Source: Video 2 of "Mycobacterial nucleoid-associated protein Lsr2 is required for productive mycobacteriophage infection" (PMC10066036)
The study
The authors use live-cell fluorescence microscopy to follow phage infection in single M. smegmatis cells, and test what the host nucleoid-associated protein Lsr2 does in it by comparing wild-type cells with cells lacking the lsr2 gene.

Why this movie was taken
It is the wild-type condition. Cells sit in a CellASIC microfluidic chamber under constant medium flow. The protocol is plain medium, then the N-QTF probe, then a 1 h pulse of Fionnbharth-mCherry reporter phage with the probe, then medium with the probe; when each step falls on the clock is not stated. Single panel, phase contrast (grey) with fluorescence overlaid. Green: N-QTF, marking newly made cell wall (mycolic acid membrane). Red has two possible sources: SYTOX Orange-stained phage particles (foci on cell surfaces) and mCherry expressed from phage DNA inside cells (cytoplasmic). Printed clock (read as h:min) runs 00:00 to 24:00 over 121 frames, about 12 min apart. Scale bar 5 µm.

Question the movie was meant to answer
After exposure to the phage, where and when do the green and red signals appear, and what becomes of individual wild-type cells?

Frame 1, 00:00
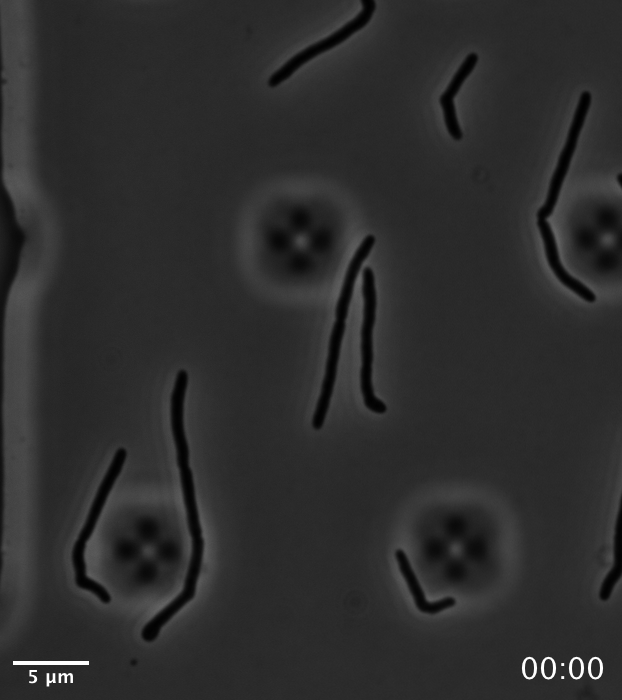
These are wild-type *Mycobacterium smegmatis*, rod-shaped bacteria held in a flow chamber. Mycobacteria elongate by adding wall near their poles, the old pole usually faster, and build a septum to divide. Ag85 mycolyltransferases assemble the outer mycolic acid membrane, and in other work the same enzymes process the quenched trehalose probe N-QTF, so its signal should report where this layer is being made. A phage must adsorb to this envelope, inject its DNA, and use host machinery to express and copy it. Stained particles can therefore reveal adsorption at the surface, while cytoplasmic mCherry would report expression of phage genes. Lsr2, which is present here, binds and bridges AT-rich DNA; the study asks whether it affects what phage DNA does inside the cell.

At 00:00 the cells look intact, uniformly phase-dark and smooth in outline, with no sign of lysis. They range from about 6 to nearly 20 µm, and the longest are probably several compartments or unseparated daughters. Sharp kinks, as in the short V-shaped pair, fit mycobacterial "snapping", when the wall breaks on one side and leaves daughters hinged. No probe, particle or mCherry signal is visible, consistent with the plain-medium stage, so this is the uninfected baseline; growth cannot be judged from one frame.

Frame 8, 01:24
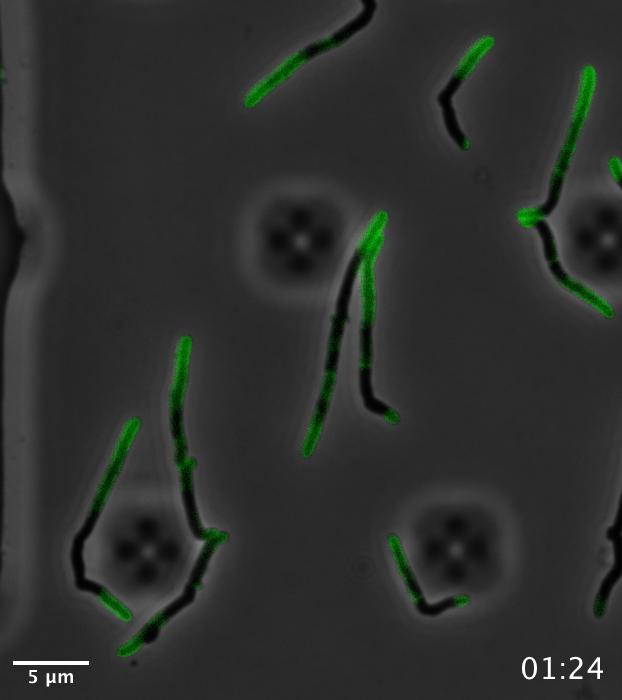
The cells are growing from their poles and separating at completed division sites, with no sign yet of infection. Free tips advance steadily from the start, about 2 µm over the interval in the faster arms (1.3–1.6 µm/h) and 0.8–1 µm in the slower ones. At several kinks and joints, stubs emerge by 00:36–00:48 and lengthen; these are probably new poles of hinged daughters growing past each other.

N-QTF labelling first appears at 01:12 and strengthens by 01:24. Because growth was already under way, this onset probably marks probe arrival, not a switch in wall synthesis. Signal is strongest at the tips and emerging stubs, with weak mid-cell bands that may be forming septa, while much of the old sidewall stays dark. The short V-shaped pair has a long labelled zone at the end that grows about 1.5 µm and only a small cap at the end that grows about 0.8 µm, fitting unequal poles. Some zones extend several micrometres, much more than the tips grew since labelling began, so Ag85 probably also acts behind the tip, or labelled lipid spreads along the membrane.

No particle or mCherry signal is visible, and every cell remains intact.

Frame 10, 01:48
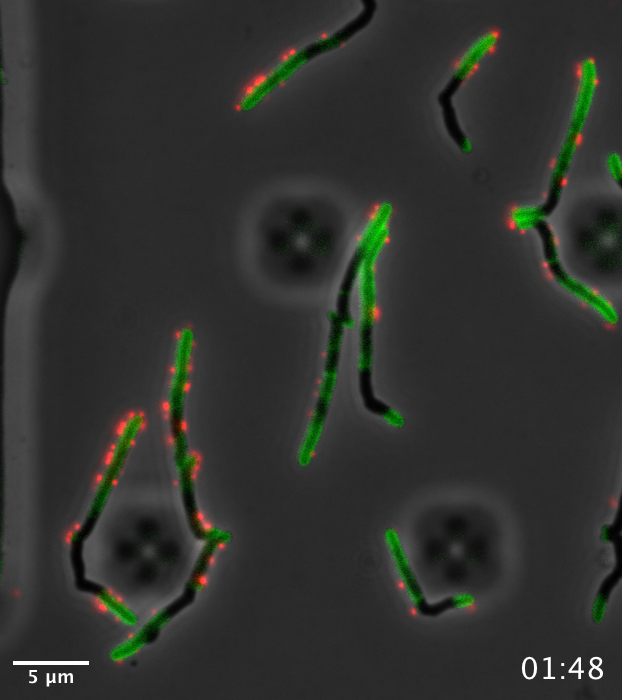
Phage are now adsorbing to the envelope, so the Fionnbharth pulse has reached the cells. A few foci sit on most cells at 01:36, and by 01:48 many more line the cell edges. Discrete surface foci fit SYTOX-stained particles arriving from the flow and staying bound.

Binding is uneven: the most strongly N-QTF-labelled stretches carry about 1.4 particles per µm of cell, against roughly 0.15 on old, unlabelled sidewall. The short V-shaped pair carries particles along its long labelled zone but none on the arm with only a small cap. Newly assembled envelope probably exposes more receptor, or is less masked than old wall. Labelling is not sufficient, though, since some labelled poles have few particles. Particle load also differs between cells, perhaps partly through uneven delivery by flow.

No clear cytoplasmic mCherry is visible, so adsorption does not yet show DNA entry or expression. Most tips still advance 0.3–0.6 µm, and new stubs lengthen at a mid-cell joint in the central cell. The V-shaped pair's heavily coated pole, however, stops after 01:36, having grown about 1 µm/h until then, so binding may already be slowing the most loaded poles.

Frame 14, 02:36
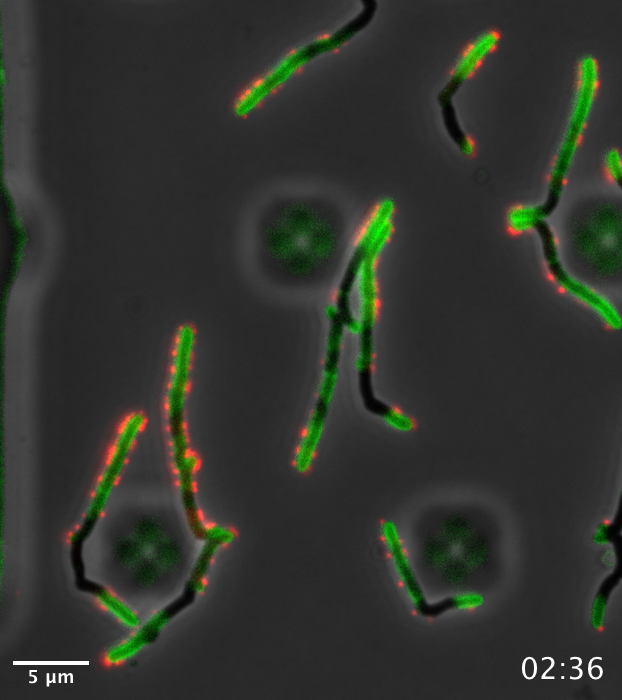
Phage keep adsorbing, and polar growth now slows across nearly the whole field, before any clear phage gene expression. Tips that grew at roughly 1–1.5 µm/h before the pulse slow from about 01:48–02:00 to mostly 0.6 µm/h or less; heavily coated poles, such as those of the leftmost cell and the V-shaped pair, almost stop, while lightly coated ones on the central and lower V-shaped cells still gain about 0.6 µm. That order suggests adsorption, or very early infection, arrests growth.

Poles that were nearly bare now carry stained particles, including the small cap of the short V-shaped pair and the lower pole of the central cell, whereas old, unlabelled sidewall mostly stays clear. This supports preferential binding to young envelope, although the central cell's new mid-cell stub is labelled and almost particle-free, and it keeps lengthening. Some earlier foci fade or disappear, notably on the lower arm of a heavily loaded cell, which could mean detachment, bleaching, or stained DNA leaving the capsid.

Beside the joint of one densely coated cell, a faint diffuse red-channel signal fills a short segment by 02:24. It rises with the surrounding foci, so it could be out-of-focus particles as easily as mCherry. No cell has lysed.

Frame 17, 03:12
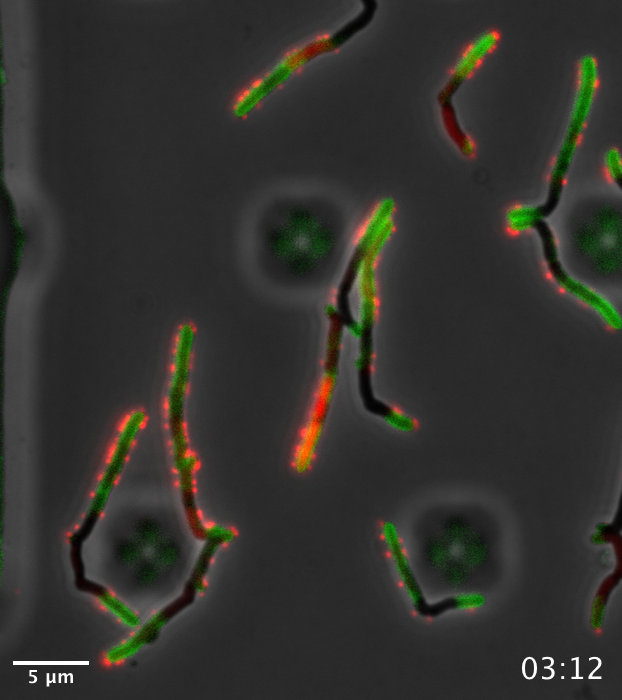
Phage DNA has now entered several cells and is being expressed: diffuse cytoplasmic mCherry builds up about 70 minutes after the first particles bound, a lag that includes mCherry maturation. In the central cell's lower arm it is faint at 02:48, clear by 03:00 and intense by 03:12, perhaps helped by genome replication. The steady build-up inside still phase-dark cells favours mCherry over stain leaking into dying ones. Weaker signal appears in the upper cell, the short V-shaped pair and the right-edge cell.

In the central arm, brightness drops sharply near an earlier N-QTF band, so that band was probably a closed septum dividing compartments. Particle load predicts expression poorly: the V-shaped pair's sparsely coated arm is positive, while the densely coated leftmost cell remains largely negative.

Coated tips have almost stopped, even in mCherry-negative cells, so arrest comes before visible expression and does not need it. In the study's movie of lsr2-lacking cells coated with another phage, BPs, poles also stall without early lysis. The exception here is the central cell's nearly particle-free mid-cell stub, which gains about 0.3 µm. N-QTF dims together on every arm and in the background glow, so that dip reflects medium or imaging, not infection. No cell has lysed.

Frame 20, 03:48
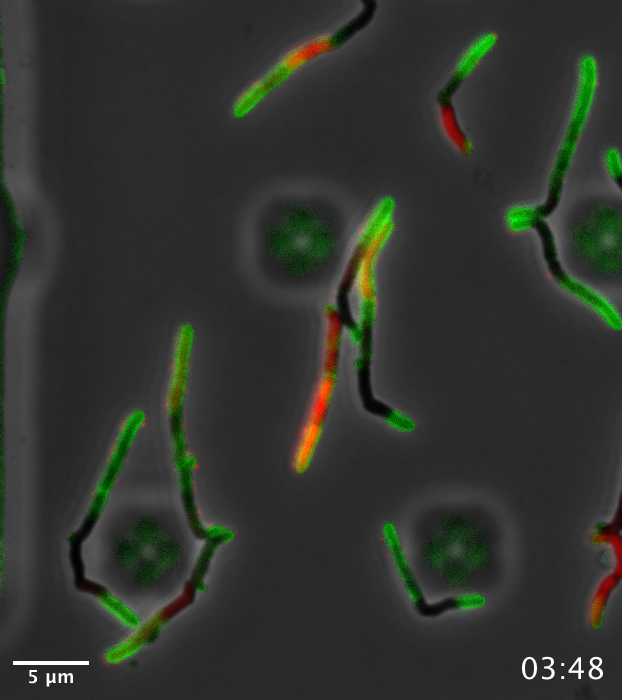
Phage gene expression is spreading compartment by compartment while the stained particles fade. mCherry intensifies in the upper cell, the right-edge cell and the second compartment of the central cell's lower arm, and appears clearly in its neighbouring arm. Sharp steps persist along these arms: in the short V-shaped pair one daughter brightens while the other stays negative. Closed septa probably trap mCherry, so each compartment follows its own infection. Neighbours may differ in DNA entry or in how soon expression begins.

Surface foci dim together on all cells, expressing or not. That synchrony points to stain loss or bleaching, with few new arrivals if the pulse has ended, rather than mass DNA injection. The faint segment beside the joint of the densely coated cell fades with them, so it was probably particle or stain signal.

Coated tips remain almost stationary even in negative cells, so growth arrest does not track visible expression. It does track particle load: the central cell's nearly particle-free, mCherry-negative stub still advances, at about 0.6 µm/h, in the same flow. No cell has lysed.

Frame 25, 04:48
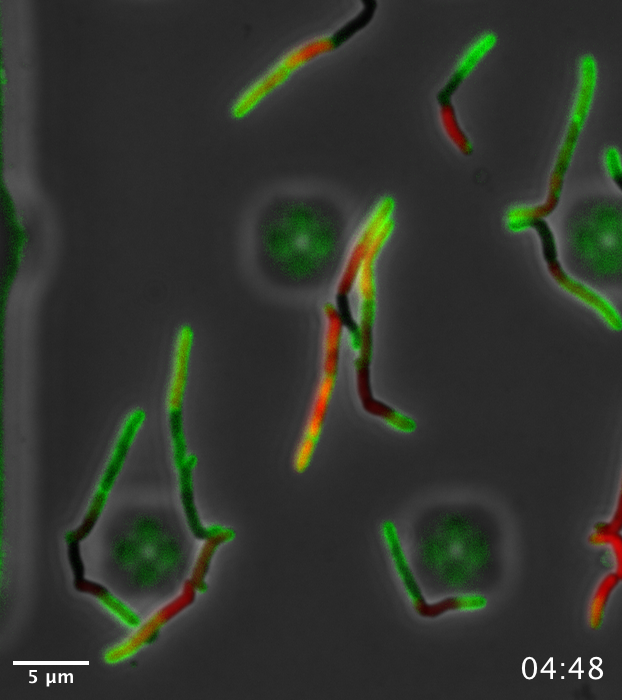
Phage expression is now starting in a second, late wave of compartments, more than two hours after the first particles bound. mCherry emerges by about 04:12 in the central cell's kinked right arm and in one arm of the lower V-shaped cell, then rises through 04:48; both arms of the upper-right cell also turn positive, with the segment beside its joint first, from about 04:00. With no lysis seen in this field, these are probably late DNA entries or slower starts after the original adsorption, not infections by local progeny. Surface foci have largely vanished, so the remaining diffuse signal is more securely cytoplasmic mCherry.

Expression still stops sharply at compartment borders, as in the upper V-shaped pair's negative daughter. The central cell's lower arm, positive earliest, stops brightening and dims toward its tip, perhaps through bleaching or reduced expression. N-QTF bands sharpen along this arm, perhaps because envelope is still being made at septa, although probe signal is rising across the whole field.

The newly positive arms had stopped growing well before their mCherry appeared, and other coated tips stay stationary. Only the central cell's dark, mCherry-negative compartment visibly keeps elongating, its stub gaining about 0.5 µm. Every cell remains phase-dark.

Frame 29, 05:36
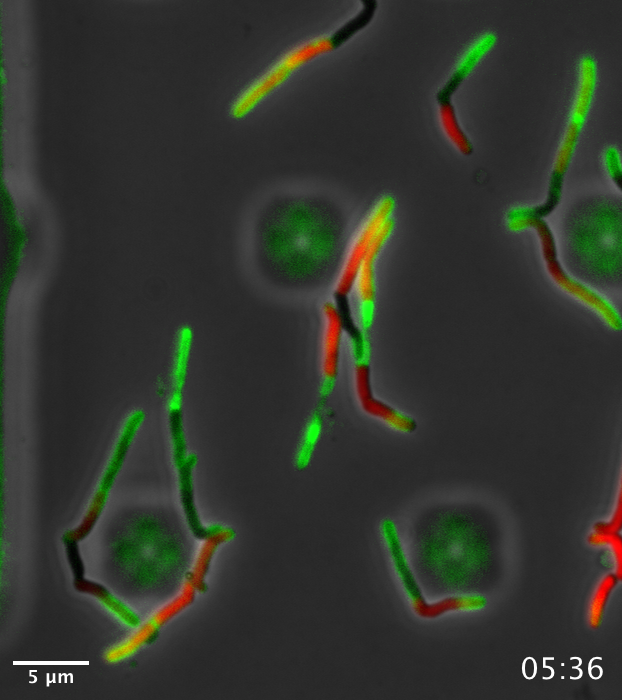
Infected compartments are now lysing, the first clear lysis in this field. Between 05:12 and 05:24 the distal part of the central cell's lower arm loses its mCherry in one interval, its mid-section thins and turns pale, and debris appears beside it. That is about 3.7 h after the first particles bound. By 05:36 two more compartments follow: one in the central cell's right-hand arm above the kink, and the upper tip of the heavily coated left-hand cell, also with debris. At 05:36 the segment beside the upper-right cell's joint has also lost its mCherry but is still phase-dark, so it has probably leaked before its wall gives way. Phage endolysins are the likely cause of the ruptures, though virions are not visible.

N-QTF-bright envelope remains as ghosts, brightest beside the breaks, perhaps because the layer collapses or damage improves probe access. Adjoining compartments keep or gain mCherry, so their septa hold. The break in the lower arm falls at the brightness step seen since 03:12, which supports a closed septum there; bands farther out either were not closed or separated compartments that failed within the same 12 min.

The left-hand tip lysed with only weak mCherry while the intense right-edge cell persists, so brightness does not predict lysis time.

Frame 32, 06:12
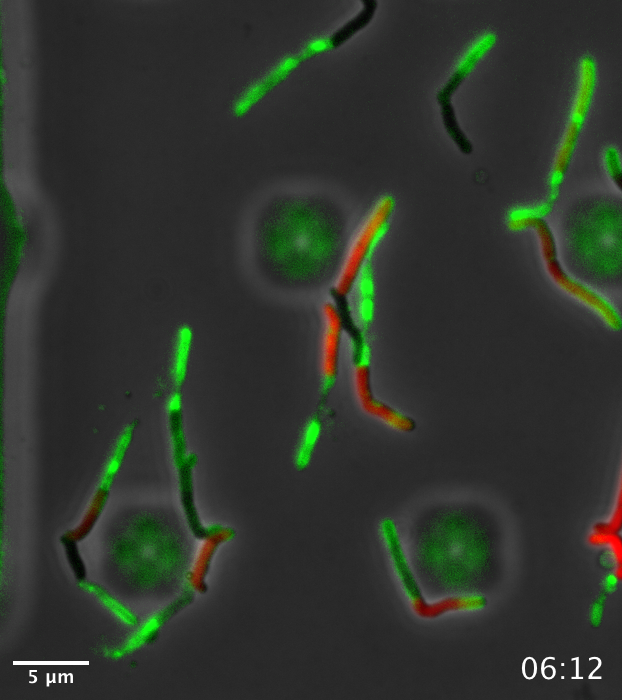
Lysis now spreads through the field, about 4 to 4.6 h after phage first bound, and still goes compartment by compartment. By 05:48 the central cell's right upper arm, the right-edge cell's lower compartment and the leftmost cell's upper arm have collapsed; by 06:00 the leftmost cell's lower arm and the brightly expressing lower arm of its heavily coated neighbour follow. The upper cell empties in two steps, inner half by 06:00 and outer half by 06:12, as expected if a closed septum separates independently timed infections.

Ghosts become thin and beaded, with N-QTF patches that brighten after rupture, perhaps from envelope collapse or continued probe processing by Ag85 left in the wall. The segment beside the upper-right cell's joint, emptied of mCherry but still dark at 05:36, is a pale ghost by 05:48, so emptying preceded collapse there. The leftmost cell's upper arm collapses without clear mCherry, so reporter-negative does not mean uninfected.

The upper V-shaped pair's expressing daughter loses its mCherry between 06:00 and 06:12 yet stays phase-dark and smooth. That is too abrupt for bleaching, so its membrane probably became leaky while the wall held. Other compartments still retain mCherry, including the central cell's brightening kinked arm.

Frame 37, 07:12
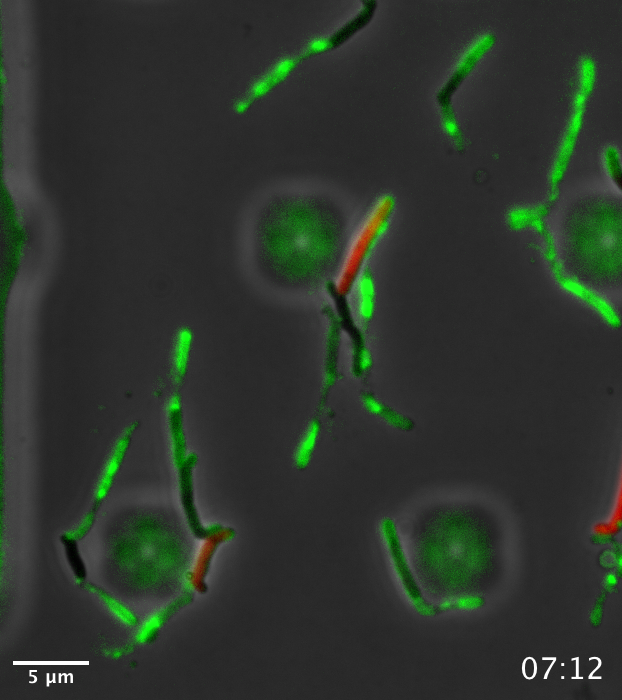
Lysis continues compartment by compartment, about 4.8 to 5.6 h after phage first bound, and now often shows two steps. The upper V-shaped pair's daughter, which had lost mCherry but kept its shape at 06:12, collapses by 06:24. Both arms of the upper-right cell lose mCherry by 06:36; the lower arm is still dark near the joint, then becomes a thin, beaded ghost by 06:48. The lower V-shaped cell's expressing arm and a left-hand compartment do the same, emptying by 06:48 and collapsing by 07:00. Probably the membrane, or a small wall breach, leaks first and the weakened wall then fails, as expected if holins act before or alongside the endolysins LysA and LysB.

The central cell's kinked arm empties by 06:24 and its intense left lower arm only by 07:12, although both were long positive. Its upper arm still holds mCherry. Several mCherry-negative compartments stay phase-dark beside ghosts, so lysed neighbours do not take them down, though undetected infection remains possible.

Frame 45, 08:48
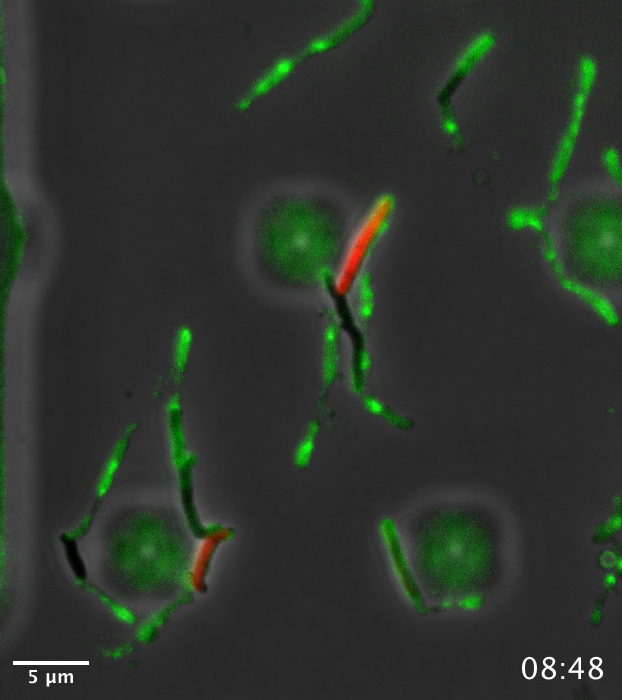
Lysis has slowed to a few stragglers, while one mCherry-negative compartment goes on growing as it has throughout. The right-edge cell repeats the two-step death: its intense mCherry is gone by 07:24 while it is still dark, and a ghost remains by 07:48. The upper cell's last phase-dark compartment becomes a pale, N-QTF-labelled ghost by 08:48 with no clear mCherry beforehand, so again a negative reporter did not guarantee survival.

The central cell's dark, mCherry-negative compartment lengthens by roughly 1 µm at its lower end, about the 0.6 µm/h its stub kept through the pulse and the lysis wave, and extends its upper end, where N-QTF now marks a cap. That stub stayed nearly free of particles, so the compartment most likely escaped infection instead of recovering from it.

The lower V-shaped cell's previously negative arm develops faint mCherry from about 07:24–07:48. That is 35–60 min after its sister emptied, shorter than the roughly 70 min lag seen earlier, so the sister's progeny are an unlikely source. Its pole carried particles and stopped growing by about 02:36, so delayed expression from the original pulse is more likely.

The central upper arm brightens and the small lower-left compartment keeps its mCherry; neither has lysed, so expression can outlast the main wave by hours.

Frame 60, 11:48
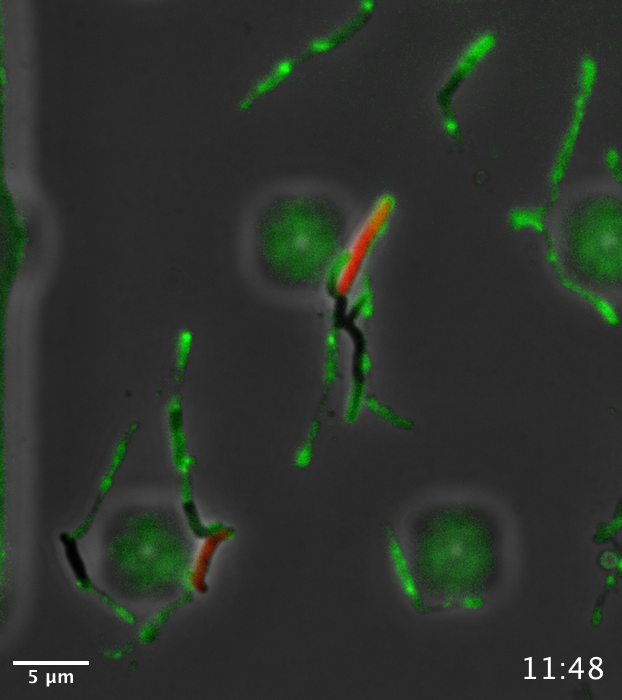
The surviving mCherry-negative compartment of the central cell keeps extending at its poles and apparently divides, while the last infected compartments die around it. Its lower pole advances about 2 µm beneath an N-QTF-labelled cap, and its upper pole extends alongside the expressing arm. By 10:24 a stub emerges at its upper bend and lengthens into a branch by 11:48, probably a new pole of a daughter growing past its sister. It shows no productive infection despite lysed neighbours; flow may carry most progeny away. From about 10:30 the leftmost cell's dark middle compartment also begins to extend at its lower end.

The lower V-shaped cell's faintly expressing arm collapses between 09:48 and 10:00. By 10:12 part of the heavily coated left-hand cell becomes an N-QTF-bright ghost without obvious mCherry, while the adjoining segment stays dark, again suggesting a closed septum. These deaths could reflect second-round infection or slow original infections.

The central upper arm and small lower-left compartment retain mCherry, no longer brightening, but neither lyse nor visibly elongate, so infection may have stalled before lysis.

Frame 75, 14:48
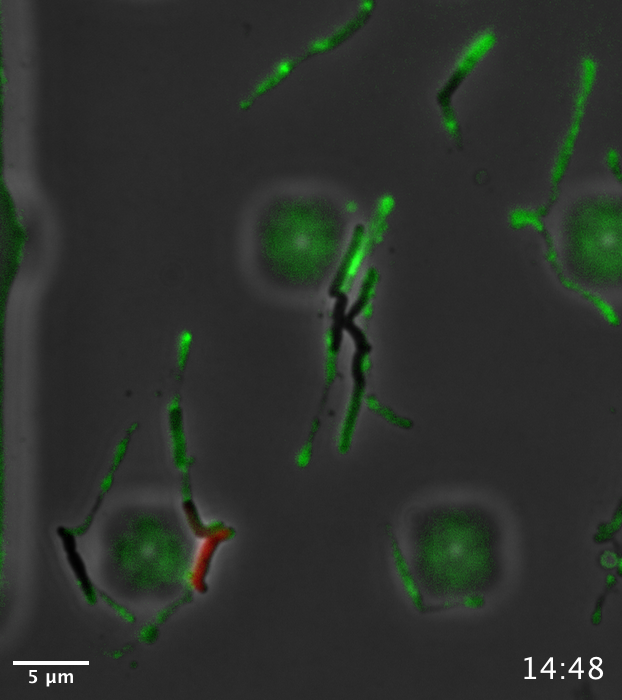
The surviving lineage keeps growing while a very late infection finally completes lysis beside it. The central cell's upper arm holds intense mCherry through 14:00 but is empty and pale by 14:12, more than 12 h after phage first bound, so my suggestion that its infection had stalled was wrong for this compartment. N-QTF then brightens along part of its broken envelope, as in earlier ghosts.

The abutting mCherry-negative survivor stays dark. Its lower pole advances about 2 µm, its upper pole extends along the ghost, and a new stub opposite the branch lengthens downward, probably another new pole of daughters sliding past each other. The left-hand dark segment also elongates, by roughly 1 µm, with an N-QTF-labelled lower end: a second survivor is growing.

The expressing lower-left compartment persists without elongating, and its dark neighbour shows faint mCherry by 14:48. This could be second-round infection, delayed expression or leakage through their septum.

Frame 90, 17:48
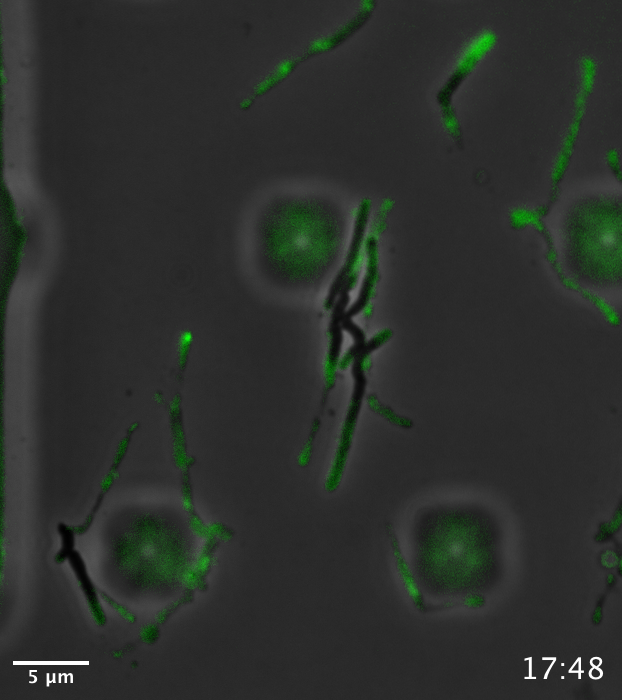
The last visibly expressing compartments now lyse, while the survivors keep growing and dividing. The lower-left compartment holds intense mCherry through 16:12 but is pale by 16:24 and an N-QTF-labelled ghost by 16:48, so my suggestion that its infection had stalled was wrong. Its neighbour brightens meanwhile, keeps its mCherry after that collapse, then empties by 17:00, about 3 h after its signal first showed. Leakage alone is therefore unlikely: the neighbour probably had its own infection, begun before the sister lysed, whether from earlier progeny or the original pulse. The labelled compartment beyond it collapses by 17:24 without obvious mCherry.

In the central lineage, the lower pole advances about 2.5 µm and the right branch about 2 µm. Stubs emerge on both sides of the central bend from about 15:12 and lengthen in opposite directions, probably new poles of daughters sliding past each other. The left-hand survivor also extends, by about 1.5 µm, and forms a side stub. The V-shaped pair's dark daughter keeps its outline but does not elongate and has been slowly losing phase contrast, so it is probably dying without rupture; an intact shape does not show viability.

